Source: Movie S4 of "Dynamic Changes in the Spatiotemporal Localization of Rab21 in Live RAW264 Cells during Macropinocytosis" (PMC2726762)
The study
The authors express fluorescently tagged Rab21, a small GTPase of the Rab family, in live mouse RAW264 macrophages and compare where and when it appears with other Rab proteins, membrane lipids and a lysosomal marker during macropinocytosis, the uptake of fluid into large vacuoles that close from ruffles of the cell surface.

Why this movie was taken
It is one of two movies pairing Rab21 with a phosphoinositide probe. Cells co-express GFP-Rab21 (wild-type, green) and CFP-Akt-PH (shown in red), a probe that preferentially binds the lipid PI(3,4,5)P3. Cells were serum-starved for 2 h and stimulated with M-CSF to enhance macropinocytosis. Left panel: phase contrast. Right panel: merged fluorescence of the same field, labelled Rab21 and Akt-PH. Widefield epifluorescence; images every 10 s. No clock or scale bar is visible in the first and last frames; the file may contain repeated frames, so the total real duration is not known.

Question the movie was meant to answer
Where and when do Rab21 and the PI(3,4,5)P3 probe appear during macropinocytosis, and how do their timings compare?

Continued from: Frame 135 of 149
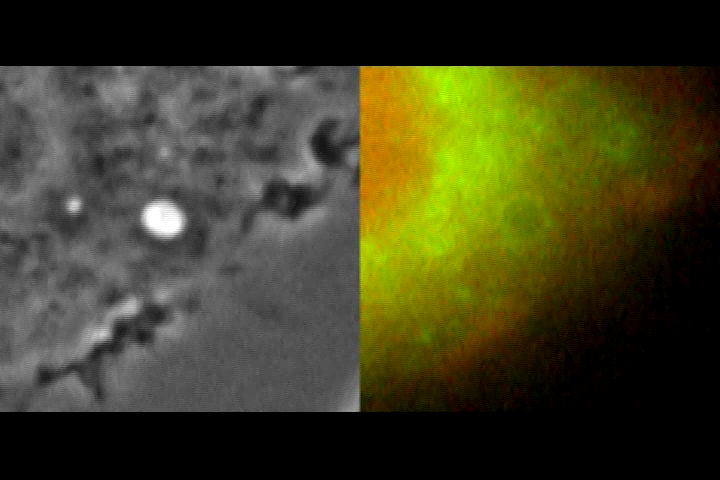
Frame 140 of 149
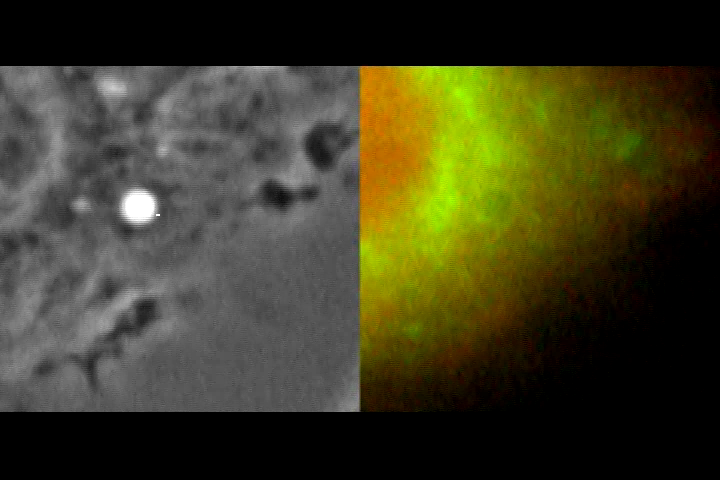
The macrophage brings its macropinosome nearly three-quarters of a diameter closer to the cell centre in one 10-s step, its longest move so far. The cell's outer edge withdraws in the same step by a little over half that distance, while the nucleus stays put. Contraction or thinning of the margin therefore probably adds to transport along microtubules. The vacuole also becomes circular and its projected area falls by another sixth or so. A focus shift, evident from the changed granules, could explain some of this, but fluid loss or membrane removal is now more plausible. The small deeper vesicle dims and lies nearer the vacuole, without visible contact.

A thin Rab21 ring around a dim centre moves with the vacuole to the edge of the Rab21-rich central cytoplasm, so Rab21 remains through this inward trip; Akt-PH stays off it. The curved outline now visible deeper in the cell is probably the nucleus, and it matches the Akt-PH-rich zone, so that signal I placed in the cell body is probably free probe in the nucleus, not PI(3,4,5)P3.

At the margin, the loop loses its pale centre and shrinks to a clump, favouring a collapsed fold over a new macropinosome.

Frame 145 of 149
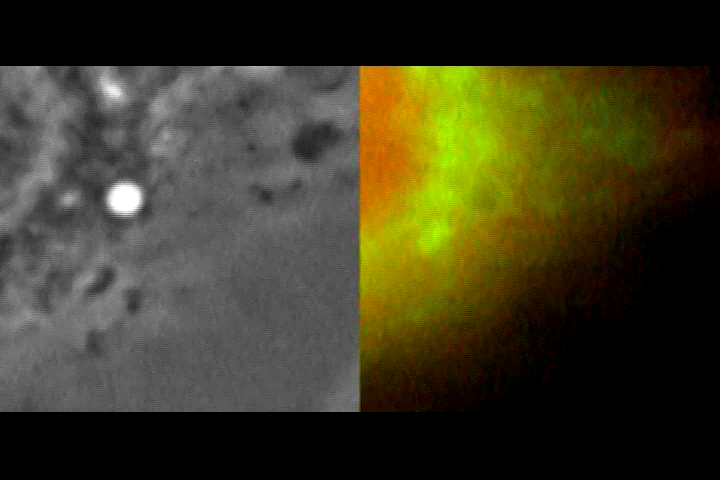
The macrophage is pulling back or thinning its margin, and its macropinosome travels with it. In one 10-s step the vacuole moves nearly another half-diameter inward, and the cell's fluorescent edge withdraws by a similar distance while the signal around the nucleus stays constant. The small deeper vesicle moves almost as far and nearly the same way, keeping its gap from the vacuole, while another bright body farther along stays put. Shared movement of edge, vesicle and vacuole suggests that retraction or cytoplasmic flow carries the pair in this step, more than transport of the vacuole alone. The vacuole stays round and its projected area falls by a further 7–10%. It has now become smaller in three successive steps although it looks brighter, which makes gradual fluid and membrane loss more likely, with focus still a possible contributor.

At the margin, the clump breaks into small dark remnants and the spiked ridge splits into separate pieces, as expected if actin-supported folds are disassembling as the edge retracts. The outer cytoplasm also looks smoother, though a focus shift contributes.

Rab21 leaves only a faint border around a dim centre at the vacuole, hard to separate from the bright Rab21-rich cytoplasm beside it. Akt-PH remains without a ring there, so the lipid phase has not resumed.

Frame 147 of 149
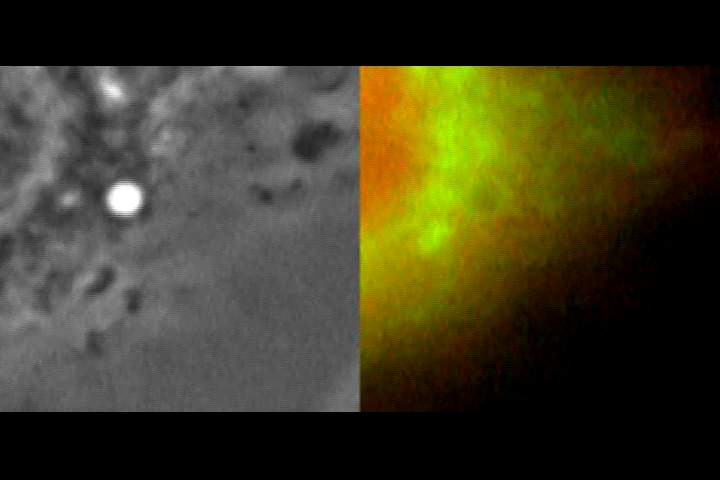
The macrophage shows no new step here: the macropinosome, the small vesicle beside it and the marginal remnants all keep their place and shape. These frames repeat a single 10-s image, so the stillness is not evidence that transport has paused or that the vacuole has stopped maturing.

The vacuole remains a round, separate compartment beside the Rab21-rich central cytoplasm. Rab21 gives only a trace of a border around its dim centre, too close to the bright cytoplasm to tell whether the GTPase is persisting or starting to leave, and Akt-PH forms no ring there. For this one vacuole, the sequence therefore stands: the PI(3,4,5)P3 probe marks the ruffle and cup, surges once the cup has narrowed, and fades as the wall breaks up, and Rab21 becomes visible during that fade and outlasts it. The movie does not capture when Rab21 finally leaves or whether the vacuole meets lysosomes, which are not labelled here.

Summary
M-CSF drives this macrophage to ruffle and drink. PI3-kinase makes PI(3,4,5)P3 in the folding membrane, actin (unlabelled) probably shapes it into a cup, and the closed vacuole then exchanges lipids for Rab proteins. Each image is held for five frames, so at 10 s per image the movie covers 30 images and about 290 s. A ruffle lengthens by frame 15 (30 s), curls into a cup by frame 20 and forms a near-complete ring by frame 40 (80 s). The cup narrows to a teardrop by frame 50, is flooded with PI(3,4,5)P3 at frame 65 (130 s) and relaxes to an oval by frame 75 (150 s). Its thick wall breaks up at frames 80–85 (160–170 s), leaving a compartment that is smooth by frame 100 and round by frame 110 (220 s). The macropinosome probably absorbs a small vesicle by frame 120, then moves inward to the Rab21-rich central cytoplasm. In the last steps the cell's margin withdraws as well.

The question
The movie answers this partly. Akt-PH marks the ruffle and cup from frame 15, peaks over the whole cup at frame 65 (130 s), has clearly fallen by frames 80–85 and is gone from the compartment by about frame 95 (190 s). Rab21 does not rise at the Akt-PH peak. It first gives a plausible partial outline at frame 85 (170 s), a ring clearly above the haze at frames 105–110 (210–220 s), and still surrounds the moving vacuole at frames 135–140. Rab21 thus follows PI(3,4,5)P3: its first outline comes about 40 s after the lipid peak, during the decline, and its clear ring about 20–30 s after the lipid has gone. The weak points are that this is one vacuole, closure is inferred from shape, overlapping membrane raises the lipid signal, whole-cell Rab21 brightness steps up at frame 90, and the ring is faint. At the end the bright cytoplasm hides the border, so Rab21's departure is not captured.

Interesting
First, PI(3,4,5)P3 does not just persist but surges when the cup has narrowed, then disappears from the new compartment within about 60 s while the adjoining ridge keeps its signal. In other macrophages Akt-PH peaks around macropinosomes after sealing, and PI3-kinase is needed to seal them (PMC8355319), so the surge may mark closure, after which phosphatases could clear the isolated membrane. I am confident in the surge and local loss, but not in their cause. Test: image Akt-PH with a membrane reference and a fluid dye that reports sealing, with SHIP1 or PTEN depleted.

Second, a touching vesicle vanishes and leaves a transient tip on the vacuole (frames 110–120), probably homotypic fusion that might also deliver Rab21, since a Rab21 patch at the vesicle fades afterwards. Confidence is moderate to low, since defocus could hide the vesicle. Test: fast confocal stacks with two sequentially loaded fluid dyes to look for content mixing.

Third, the vacuole keeps its size until frame 130, then its projected area falls in three successive steps, to about a third below frame 125 by the end. This fits fluid and membrane loss; in other macrophages shrinkage depends on sodium and chloride leaving the vacuole (PMC9203271). Over the same steps the cell edge retracts, so part of the inward travel is probably carried by the retracting cytoplasm. Confidence is moderate, because focus changed. Test: measure volume in three dimensions while blocking ion channels, and track inert beads beside the vacuole with microtubules or myosin inhibited.

